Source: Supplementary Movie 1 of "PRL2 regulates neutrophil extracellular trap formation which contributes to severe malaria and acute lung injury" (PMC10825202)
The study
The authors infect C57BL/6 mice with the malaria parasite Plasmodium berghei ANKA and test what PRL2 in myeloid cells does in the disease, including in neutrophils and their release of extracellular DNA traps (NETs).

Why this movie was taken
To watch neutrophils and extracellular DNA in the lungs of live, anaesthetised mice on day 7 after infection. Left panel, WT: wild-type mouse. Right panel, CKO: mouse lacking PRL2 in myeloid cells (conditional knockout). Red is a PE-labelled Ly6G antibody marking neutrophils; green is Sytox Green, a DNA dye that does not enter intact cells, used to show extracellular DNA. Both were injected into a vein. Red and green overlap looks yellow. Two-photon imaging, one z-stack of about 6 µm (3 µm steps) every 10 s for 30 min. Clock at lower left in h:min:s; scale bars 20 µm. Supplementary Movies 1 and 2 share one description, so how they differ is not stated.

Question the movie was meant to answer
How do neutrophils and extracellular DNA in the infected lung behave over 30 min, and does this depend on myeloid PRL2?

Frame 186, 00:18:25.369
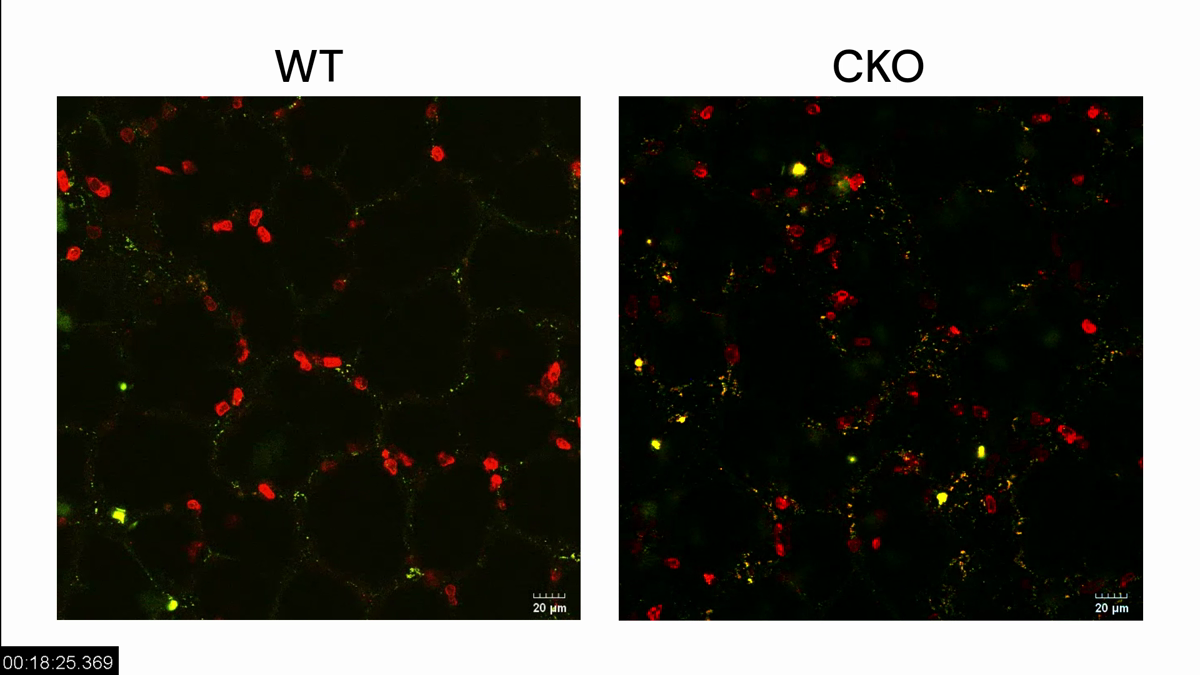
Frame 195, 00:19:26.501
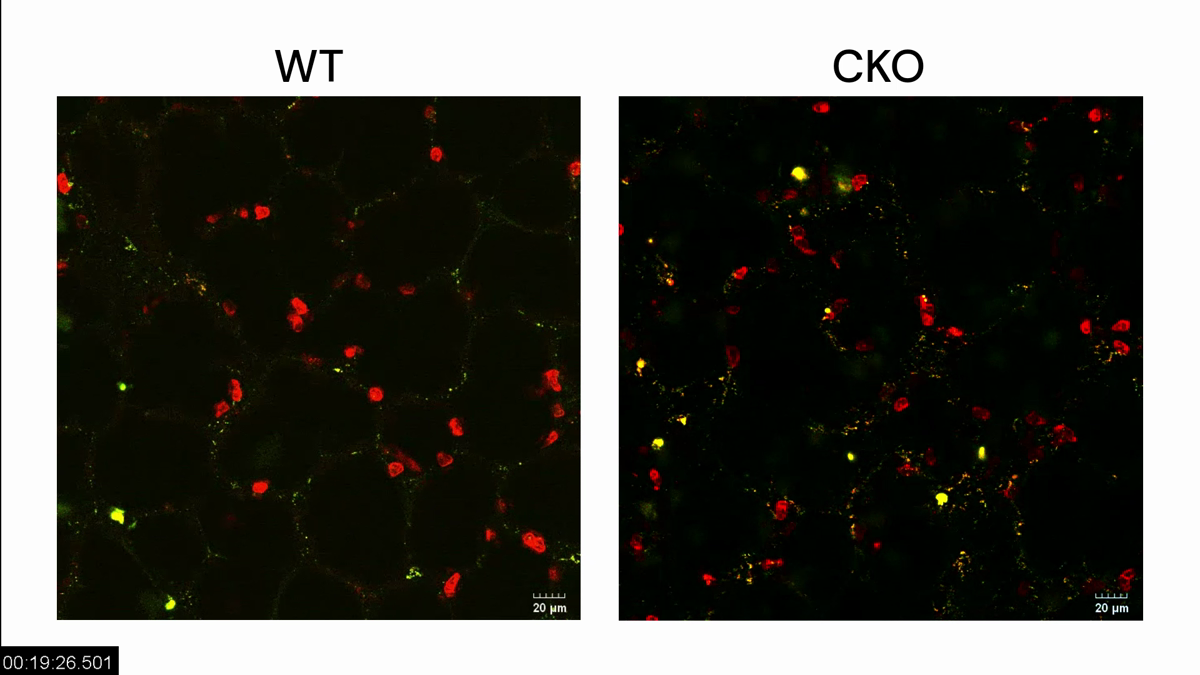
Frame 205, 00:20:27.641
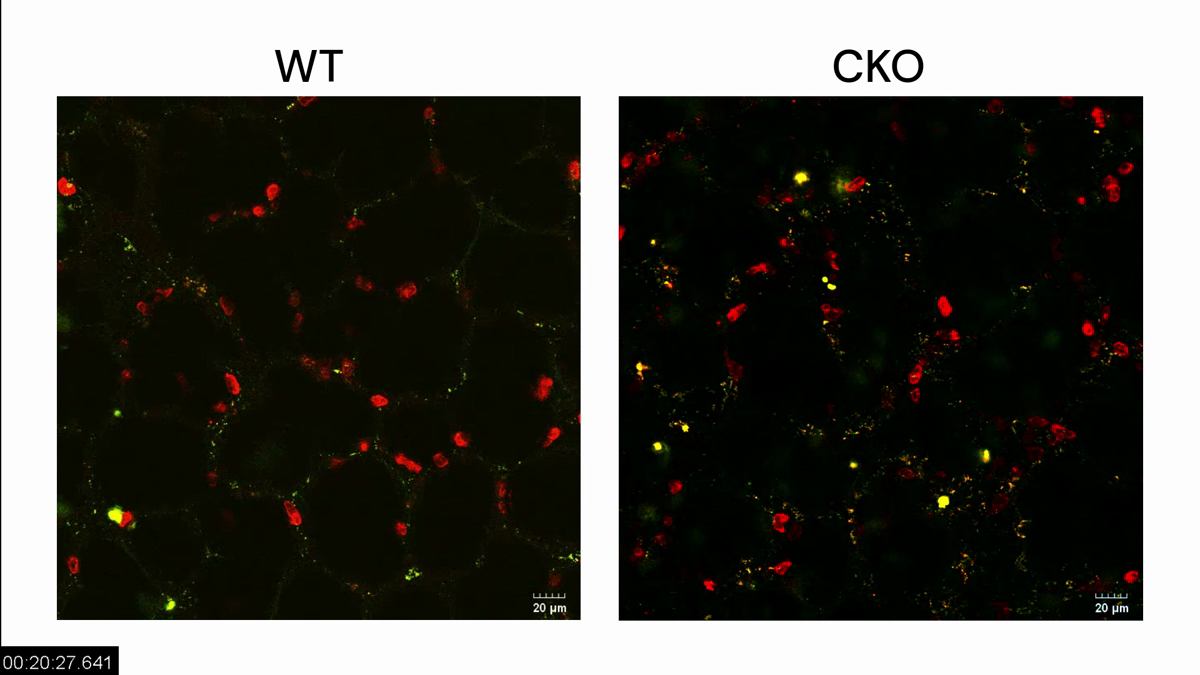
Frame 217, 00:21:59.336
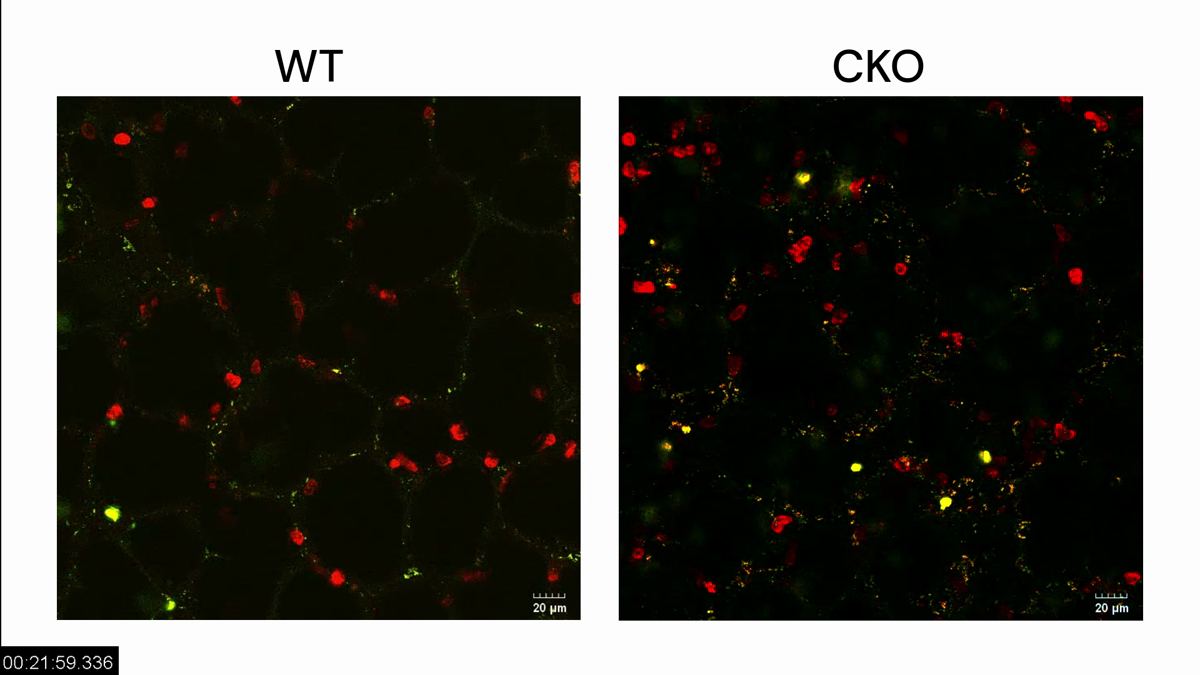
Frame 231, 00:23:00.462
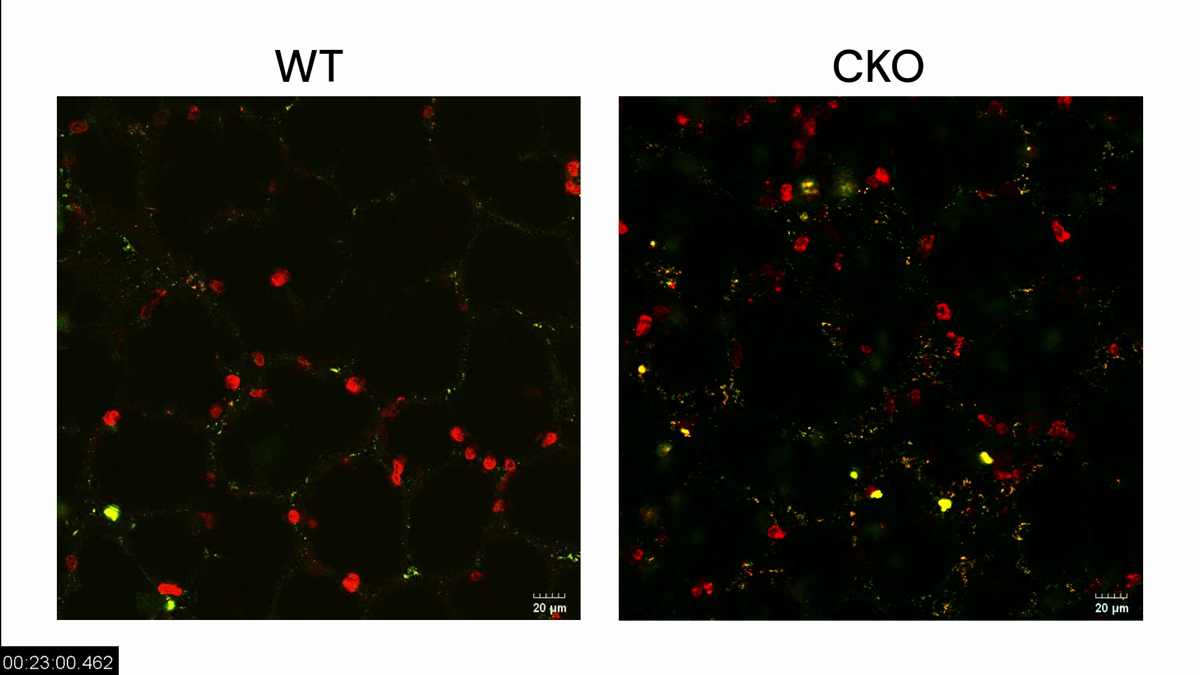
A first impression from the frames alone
A round, Ly6G-poor DNA particle travels by stops and starts through the capillaries. Seen: a compact spot with strong Sytox and little Ly6G appears by frame 186. It shifts near frame 205, is contacted by a neutrophil for nearly three minutes, stays after that cell leaves, and probably lodges further along the septum by frame 300. It remains round and does not spread. Unlike most other bright bodies, it lacks clear Ly6G. Inference: it may not come from a neutrophil at all. Candidates are a damaged schizont or parasitised red cell, a naked megakaryocyte nucleus, an apoptotic nucleus or a loose NET fragment. Established: P. berghei schizonts accumulate in lung, and megakaryocyte nuclei can lodge there.

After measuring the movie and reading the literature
A small DNA-dye speck hops through lung capillaries
In the lung of one malaria-infected wild-type mouse, a single round body about 3 micrometres wide that glows in the DNA-dye channel arrives already bright, lodges in an alveolar wall, moves on, is briefly covered and then left behind by a neutrophil, and probably moves once more; what it is made of was not tested.

One speck, in 1 of 12 mouse fields, does what the first reader described; its identity is untested. No control separates dye from autofluorescence, no vessel dye shows it is intravascular, and there is no parasite or platelet-lineage label.

Seen: in the wild-type lung the speck is absent at frame 180 and fully bright at frame 181. It parks on a septum for about two minutes, shifts about 5 um at frame 202 and about 12 um more by frame 205, slides on and parks until frame 282. It then moves and leaves the thin imaged slab. A spot of the same width and colour is 29 um away from frame 292; that this is the same object is inferred, about 85%. Neighbouring bodies do not move. Width stays near 3 um, with no spreading.

A neutrophil follows the same path. The speck had begun moving before contact, so contact did not start the first hop. In frames 214-223 the two slide together; pushing and a shared current cannot be told apart. The cell covers the speck at frames 232-234 and is gone at 235, leaving it.

The speck has no detectable Ly6G: red is about 0.58 of green, below septal puncta. But a static green object has the same ratio, and the speck itself turns yellow when saturated. The large 'double-positive' bodies are somewhat redder at matched green, by 7-27%. The reader's contrast is therefore real but small, and display colour cannot assign origin.

A condensed host nucleus or DNA fragment fits best, about 60%; a damaged parasitised cell (schizonts gather in lung) and autofluorescent debris remain open.

Repetition is weak: no second hopping speck was confirmed in Movie 2's ten fields. One field, WT3, shows a different, longer body, about 8 by 16-35 um, that passes between capillaries and relodges about 95 to 125 um away, then vanishes; it is generally redder, so it is not a second Ly6G-poor case. WT1 has a compact green body for about three minutes.

The source shows the speck unmarked in Fig. 2c and the WT3 body in Supplementary Fig. 3, without comment in the passages read. Sepsis work already reports cell-free NETs apparently entrapped in lung capillaries. What is left is one tracked, stepwise transit in a malaria lung. These two bodies show only that arrival in a field can occur without local release; whether that touches the paper's counts was not tested.

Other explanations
1. Damaged schizont, parasitised red cell or merozoite cluster, about 20%. FOR: size fits (inference); P. berghei schizonts accumulate in lung; parasitaemia near day 7 is roughly 5-10% in a related experiment of the paper. AGAINST: intact cells should exclude Sytox and adhere; no parasite label, so untested.

2. Autofluorescent or pigment-laden debris, not DNA, about 12%. FOR: red/green ratio overlaps tissue background. AGAINST: bright enough to saturate green, sharply round. Needs spectral imaging or an unstained control; untested.

3. Naked megakaryocyte nucleus, about 2%. AGAINST: far smaller than the forms in the review read.

4. Remaining causes, about 6%, mainly image artefacts or unrelated objects for the first hop. Separately, about 15% that the spot after frame 292 is another object.

5. Neutrophil capture or carriage: not supported; overlap lasts two distinct images in a thin stack and the speck remains. Pushing in frames 214-223 against a shared current is undecided; the first hop began before contact.

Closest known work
Nearest, opened: PMC4221155, murine sepsis: circulating cell-free NETs, fragmented or cotton-like, 'appeared to be entrapped in pulmonary capillaries'. Same: free dye-positive material lodging in lung capillaries. Differs: sepsis; lungs imaged after excision; other labels. Left as new in the passages read: image-by-image stepwise movement of one compact speck, and its encounter with a neutrophil, in a live malaria lung.
PMC9745136 (opened): megakaryocytes and near-naked nuclei in lung vessels; much larger objects.
PMC2947991 (opened): P. berghei schizonts accumulate in lung; no moving Sytox-positive body in the passages read.
Seen only as search hits: PMC10897202 (NETs and large vesicles in vivo); PMC13419584 (anuclear neutrophil cytoplasts in lung); PMC5142790 (neutrophils in malaria lung injury).

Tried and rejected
Rejected: drift; duplicate frames as the cause of pauses (they recur every third frame, pauses last minutes); spreading NET; megakaryocyte nucleus for the speck.

Results against or not usable: (a) the census of low-red short-lived tracks gave 4 in Movie 1 WT (all this one speck), 0 in Movie 1 CKO, and WT1-5 = 3, 13, 1, 0, 14, CKO1-5 = 7, 0, 0, 1, 0; most listed for WT2 and WT5 scarcely moved and look like flickering septal puncta, so counts are not evidence. (b) Only two printed tracks moved more than 12 um, both in CKO1, not individually verified; lists were cut at nine per panel. (c) The fixed colour cut is biased: display red/green differs by panel (median 0.82 WT, 1.09 CKO in Movie 1), so no genotype comparison is made. (d) Large WT bodies are 7-27% redder than the speck at matched green, favouring the reader's contrast. (e) The moving WT3 body has ratio about 0.6-0.9 depending on brightness, generally redder than the speck, so Ly6G is not excluded for it. (f) Red-green correlation is near zero to 0.3 in frames 217-222 because the neighbouring neutrophil adds red; not used. (g) In a check, values at 694,312 are the scale bar, not the body.

